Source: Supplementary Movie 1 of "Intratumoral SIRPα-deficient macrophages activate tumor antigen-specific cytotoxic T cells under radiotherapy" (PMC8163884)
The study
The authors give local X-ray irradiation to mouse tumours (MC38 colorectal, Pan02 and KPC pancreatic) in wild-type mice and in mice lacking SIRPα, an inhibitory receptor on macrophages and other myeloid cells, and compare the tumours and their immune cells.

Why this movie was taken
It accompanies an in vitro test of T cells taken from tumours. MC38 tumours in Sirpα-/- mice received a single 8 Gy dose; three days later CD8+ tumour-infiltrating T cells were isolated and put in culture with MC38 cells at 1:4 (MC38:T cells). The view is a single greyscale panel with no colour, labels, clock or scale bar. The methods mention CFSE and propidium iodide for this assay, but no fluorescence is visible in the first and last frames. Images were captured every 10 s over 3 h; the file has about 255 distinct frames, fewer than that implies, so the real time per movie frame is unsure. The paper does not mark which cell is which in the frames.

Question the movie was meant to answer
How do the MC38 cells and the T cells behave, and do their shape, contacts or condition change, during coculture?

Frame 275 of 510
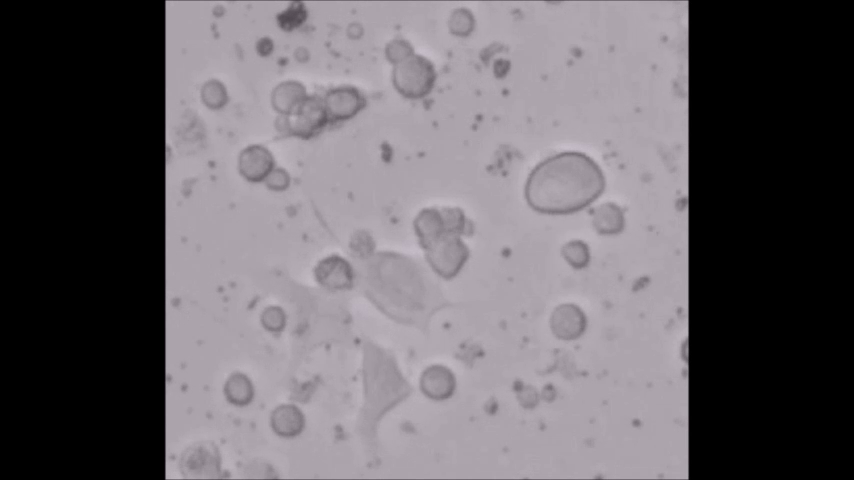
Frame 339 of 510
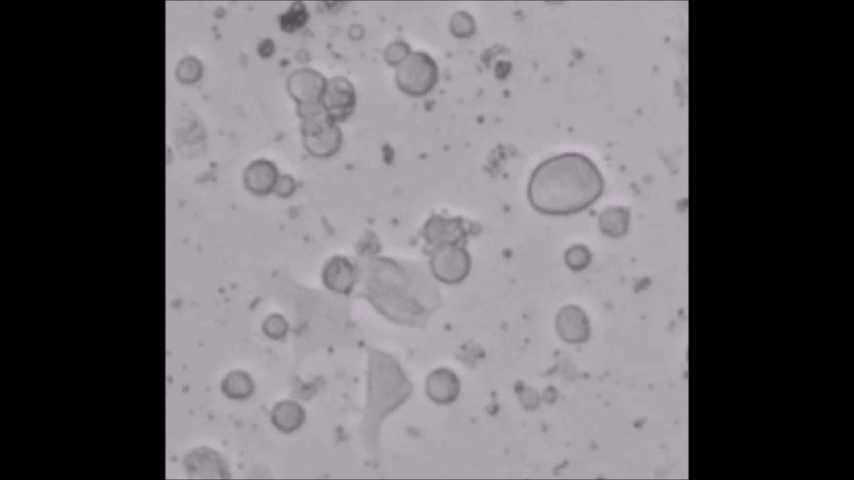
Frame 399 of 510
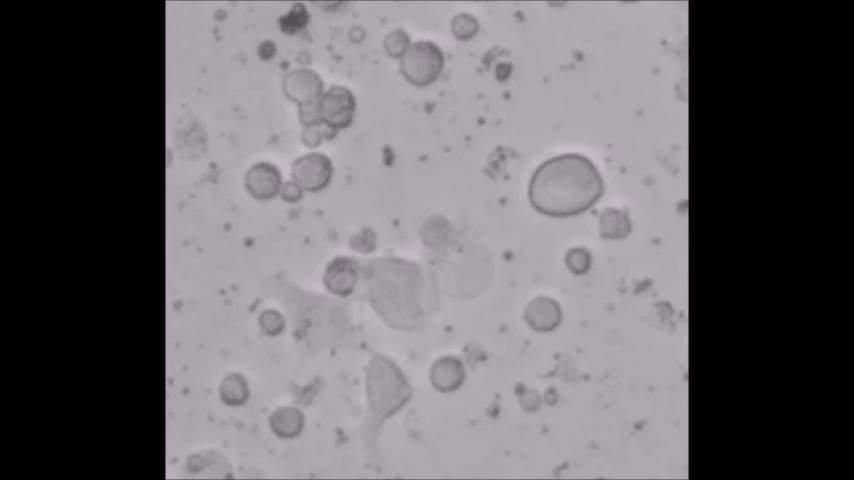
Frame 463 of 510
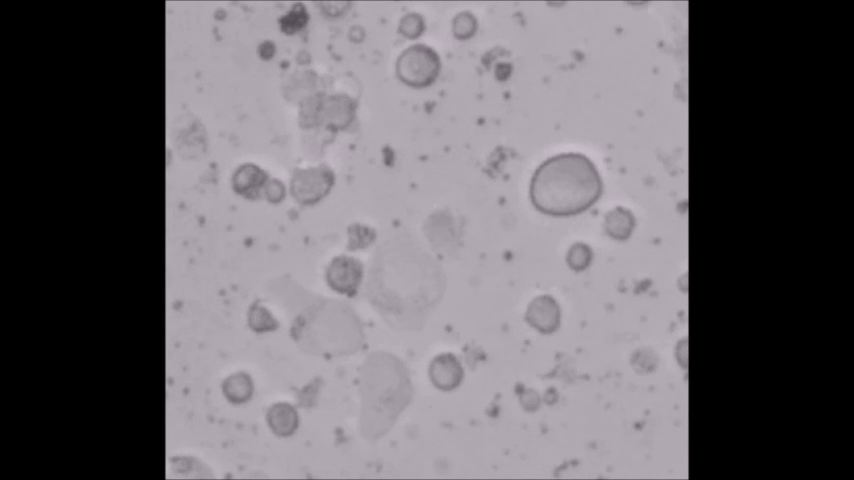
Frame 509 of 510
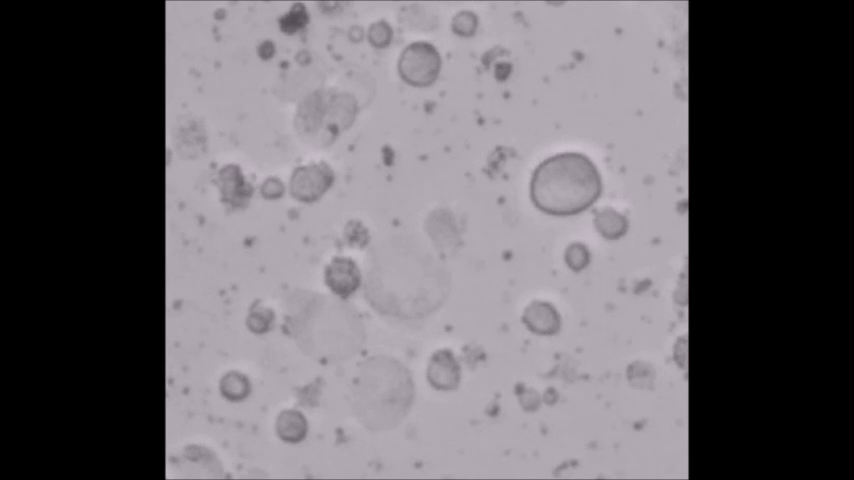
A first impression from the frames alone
Membrane lysis seems to pass outward from neighbour to neighbour after the central cell ruptures. Seen: the central cell turns into a pale balloon by 392-399, and the balloon reaches the edge of the adjacent elongated cell. The elongated cell shows pale bulges at 407 and is a balloon by 421. The flat and lowest cells next to it then fade (about 421-463), and the more distant upper remnants fade between 450 and 463. Round cells and the large cell in the same field keep sharp rims, so focus loss is unlikely. The notes record the clustering in time but not its spatial order. Known: lytic deaths such as ferroptosis can spread between neighbouring cells, and CD8+ T-cell interferon-gamma can sensitise tumour cells to ferroptosis. Inference: contents or lipid damage from the first lysed cell may have pushed already injured neighbours over the edge. With so few cells, shared light or culture stress, or similar delays after separate T-cell hits, could give the same order.

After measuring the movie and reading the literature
Late cell bursting, but no proven neighbour spread
Several tumour cells swell into pale balloons and fade one after another late in the movie, but their positions and timing do not show that one bursting cell makes the next one burst.

The tests this claim needs most, tumour-only wells, death or lipid dyes, a ferroptosis blocker and deliberate lysis of one cell, cannot be run on these movies. The one independent order test, Movie 2, came out against it.

In this coculture tumour cells swell into pale balloons and lose contrast. The first reader saw this begin late in a central cell and seemingly move outward. The lysis is real in 5 of 6 followed cells or remnants. The central remnant becomes a ghost by frame 399; the elongated, flat, lowest and upper cells follow. A large oval cell and fixed debris stay unchanged, so focus, drift and bleaching do not explain it.

Some evidence favours spread. The balloon reaches the elongated cell just as that cell begins to bleb, and the facing edge is among the first to change, though its neighbour's halo may contribute. In 3 of 4 steps the next cell to lyse is the nearest survivor, which random order would give about 9% of the time.

Other evidence does not. The elongated cell changes all round its outline within about 8 frames, and its first discrete blebs are on the top and lower left. The distant upper remnant thins at about the same time as the nearer lowest cell. The oval, no farther than one of the cells that died, survives. Distance and delay are not significantly related (p=0.17-0.39), but six cells make this a weak test.

The cells' histories offer a simpler account. The central cell was blebbing by 167 and beside the elongated cell long before it burst. The upper cell collapsed at 262-275, 160-190 frames before it faded. Late ballooning of such corpses fits secondary necrosis, an inference without a marker.

Movie 2 also has late lysis, but 0 of 4 informative steps go to the nearest survivor; two cells about 190 px apart start almost together, and the cell nearest the early right-hand one goes last. A few round cells there fade too, so general stress is not excluded. In Movie 3 only two cells are followed, about 195-200 frames apart.

The paper presents these movies as T-cell killing and plots total death (Figs 4g, 6h), without spatial order. Neighbour spread is established for ferroptosis, and delayed, multi-hit and serial T-cell killing is established too. The best reading is staggered T-cell-associated lysis, with one suggestive, unproven touching pair.

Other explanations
1. Local coupling of the central and elongated pair only (1 pair of 1; contents, lipid peroxide or push): about 14%. For: contact, about 10-frame delay, facing edge changes at 393. Against: first discrete blebs lie elsewhere; whole outline changes within 8 frames; the two had been adjacent for about 180 frames. 2. A multi-cell lytic wave, for example ferroptotic: about 4%. For: 3 of 4 nearest-survivor steps (about 0.09) and rho 0.80 without the oval. Against: permutation p=0.17-0.40 in Movie 1; Movie 2 rho -0.10, p=0.61, and 0 of 4 steps; the oval survives. No lipid or ROS marker. 3. Light or medium stress alone: about 4%. For: late clustering in all movies; some round cells also fade in Movie 2. Against: most round cells keep rims; Fig. 4g shows little death in control and WT-T-cell wells, but those are not imaged under this light. 4. Focus or drift: excluded.

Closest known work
Nearest: PMC11947162 (opened, passages): optogenetic ferroptosis spreads to adjacent cells by membrane contact, with distance statistics and lipid oxidation; here one touching pair, no marker or inhibitor. PMC11639682 (opened, passages): ferroptotic waves at about 5.5 um/min that cross 35-118 um gaps; here no scale, sure clock or constant front. PMC8410835 (opened, passages): additive T-cell hits kill solid-tumour cells after a lag, and one T cell can serially kill several neighbours; the nearest account of staggered, clustered death. Left as new: nothing shown, only an untested hint from one pair in a T-cell coculture. PMC13440254 (ferroptosis spread review), PMC10987646 and PMC12401683 (NINJ1 rupture): not opened, abstracts only.

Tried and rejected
Focus, drift, bleaching and noise (rejected by controls). Bright spot at 391 as a T-cell hit (looks like settling debris, as in the flat cell at 369-373). My first statement that the elongated cell's change starts away from the balloon was too strong: the sector test puts the facing edge among the earliest. Round cell at upper right as a control (it moves). Movie 2 template matches for left diamond and left round cells drift, so several onsets are by eye. Contrast sheets in a check were saturated and redone. Alternative onset choices left the permutation result unchanged; six cells give low power. Cannot be run here: tumour-only wells, death and lipid dyes, ferrostatin, laser lysis of one cell.

